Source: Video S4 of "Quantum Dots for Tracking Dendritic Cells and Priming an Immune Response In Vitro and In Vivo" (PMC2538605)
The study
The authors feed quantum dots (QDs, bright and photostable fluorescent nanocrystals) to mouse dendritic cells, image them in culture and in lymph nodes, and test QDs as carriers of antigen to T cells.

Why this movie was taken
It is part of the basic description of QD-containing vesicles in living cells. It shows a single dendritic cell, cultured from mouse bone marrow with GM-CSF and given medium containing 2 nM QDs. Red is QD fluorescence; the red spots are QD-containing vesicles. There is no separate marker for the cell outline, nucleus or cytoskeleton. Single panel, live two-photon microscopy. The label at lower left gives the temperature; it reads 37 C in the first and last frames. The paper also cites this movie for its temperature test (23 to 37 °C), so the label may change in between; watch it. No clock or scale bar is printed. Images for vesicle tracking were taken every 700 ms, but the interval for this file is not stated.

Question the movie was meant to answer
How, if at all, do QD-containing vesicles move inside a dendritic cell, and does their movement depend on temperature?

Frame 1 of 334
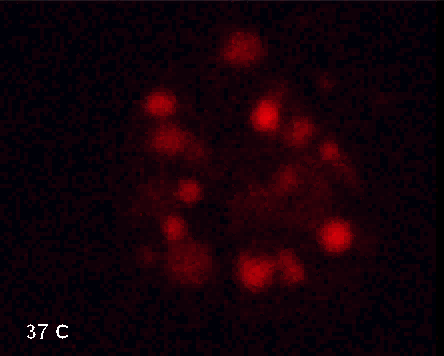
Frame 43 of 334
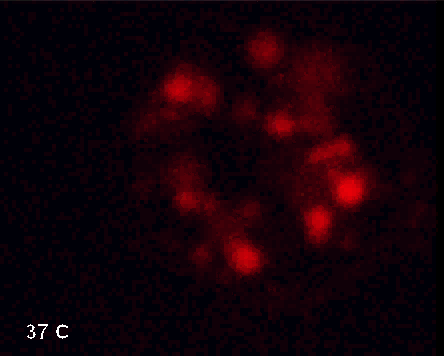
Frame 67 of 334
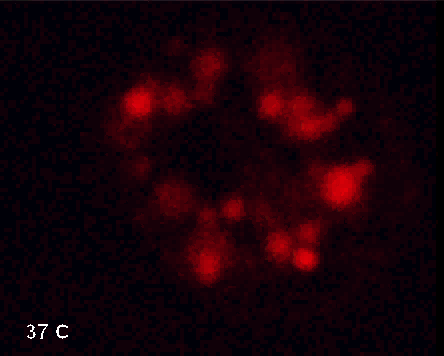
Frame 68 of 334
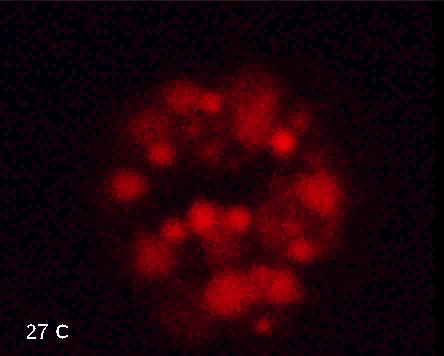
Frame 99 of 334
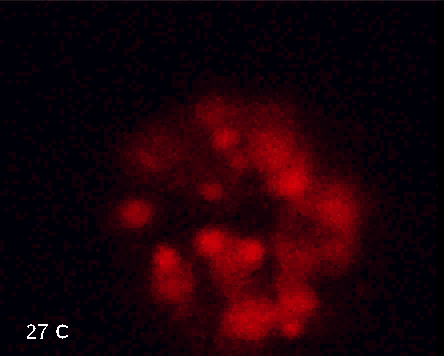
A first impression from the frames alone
Vesicle mobility falls in steps with cooling and recovers twice, in line with one temperature coefficient of about 2. My notes put drift-free movement per frame at about half of the 37 °C value at 27 °C and about two-fifths at 23 °C, with all three 37 °C stretches nearly equal. A single twofold change per 10 °C predicts about 0.5 and 0.38, so both cold points fit one smooth law without a threshold between 27 and 23 °C. Known motor enzymes show this kind of dependence, and fluid viscosity changes far less. Inference: ATP-driven activity sets most of the movement, and the machinery is not damaged by cooling. Cautions are the unknown frame interval and possibly different cells at each switch.

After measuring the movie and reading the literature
Cooling slows vesicles, as the paper already reports
In one movie of a mouse dendritic cell, fluorescent vesicles wander far less at 27 and 23 °C than at 37 °C and recover on both rewarmings, a roughly twofold change per 10 °C that the source paper already states and plots.

Dendritic cells haul swallowed material about in vesicles along microtubules. The first reader proposed that this traffic slows in steps with cooling, recovers twice, and follows one temperature coefficient of about two.

What the files cannot test comes first. There is no inert tracer, no ATP-depleted cell and no printed clock, and image similarity across the four cuts is no better than for unrelated frames, so the same cell cannot be proved.

What is seen is a reversible slowing in this one movie. Both cold stretches are slower than all three warm ones. Spreading rate was 2.01, 2.12 and 1.80 px² per frame at 37 °C, 0.87 at 27 °C and 0.64 at 23 °C. A tracking-free measure separates six of six cold thirds from nine of nine warm thirds. Most cold tracks, 44 of 60 and 56 of 61, fall below the warm median, but not all. Simulations show that noise does not create the difference and that tracking understates fast motion. The measure finds a known case: nocodazole slows image change strongly in Video S6, while cytochalasin D and calyculin A do little in S5 and S7.

Several results go against the reader. Movement per frame fell only to 0.64-0.77 and 0.61-0.71 of warm; the factor of two appears in spreading rate. The step from 27 to 23 °C is not resolved: all six mean-step intervals include no change, and decorrelation orders the two the other way. Under one tracking setting a third of the 23 °C stretch looked as fast as warm, around a focus jump; the frames either side were slow. A purified-kinesin break at 27 °C is in print. Absence of a threshold therefore cannot be claimed.

The frame interval is eased by inference: 67, 67, 66, 67 and 67 frames are exactly five 200-frame stacks thinned to every third image.

The likeliest explanation is reversible slowing of microtubule-dependent transport. That motors set its temperature dependence is inferred: nocodazole shows that microtubules are needed, and water viscosity changes too little, but cytoplasmic mechanics were not measured.

None of this is new. The paper states that temperature reversibly increased vesicle velocity with a Q10 of about 2, citing this movie. Fig. 2M fits one line through 23, 27, 35 and 37 °C, and my reading of its points gives 0.51 and 0.42, the reader's own figures. The finding rediscovers a published result and adds an unsupported claim about thresholds.

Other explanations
(1) Different cell or focal plane at each switch as main cause: about 12%. Layout changes at the cuts and identity is unproved; the alternation warm-cold-warm-cold-warm and the paper's 3 experiments argue against it.
(2) Unequal frame interval: about 5%. Thinning arithmetic and the 700 ms in Methods argue against it; no clock is printed.
(3) Passive motion in a cytoplasm that stiffens on cooling, as a major part: about 25%. Nocodazole slowing argues against purely passive motion, but no inert tracer was filmed.
(4) Tracking artefact from denser or brighter cold frames: about 3%. Detections per frame are 27.2 and 28.7 cold against 21.3, 27.1 and 25.1 warm, decorrelation agrees without tracking, and simulated bias shrinks the effect.
(5) Break or plateau near 27 °C instead of one smooth law: cannot tell, about 30%. All 6 mean-step intervals for 23/27 include 1, while the MSD slope leans towards a further fall.
(6) Photodamage trend: about 2%; motion recovers twice.

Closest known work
PMC2538605 (opened in passages, Figs 2 and 3 viewed): same movie, same claim, reversible, Q10 about 2. Differs only in metric: velocity at 700 ms there, MSD slope and decorrelation on the thinned movie here. Nothing biological is left as new.
PMC7959718 (review, opened in passages): summarises Arrhenius-type dependence of intracellular transport, e.g. rabbit axonal transport with Q10 2.33 over 13-42 °C, and kinesin gliding with a break at 27 °C (79 kJ/mol above, 5 below). Same kind of temperature dependence; nerves and purified motors rather than dendritic-cell vesicles. The break shows that one smooth law cannot be assumed.
PMC3167862 (search summary only): dynein-driven early endosome motion; no temperature series in the summary.

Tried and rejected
Raw frame difference: dominated by noise, gain and brightness. Tracking on the 4x-upsampled frames: noisier, replaced by native-pixel tracking. First decorrelation attempt failed on a library argument, redone in a check. Stretch thirds: no slow equilibration; one outlying 23 °C third, at frames with a focus or brightness jump. Cell-identity test across cuts: uninformative. S6 frames 85-104 and S7 frames 47-57 include frozen title cards and were left out. Speeds in µm/min not reported, because interval and scale are only inferred. Seven literature searches gave no closer dendritic-cell temperature series than the source paper.

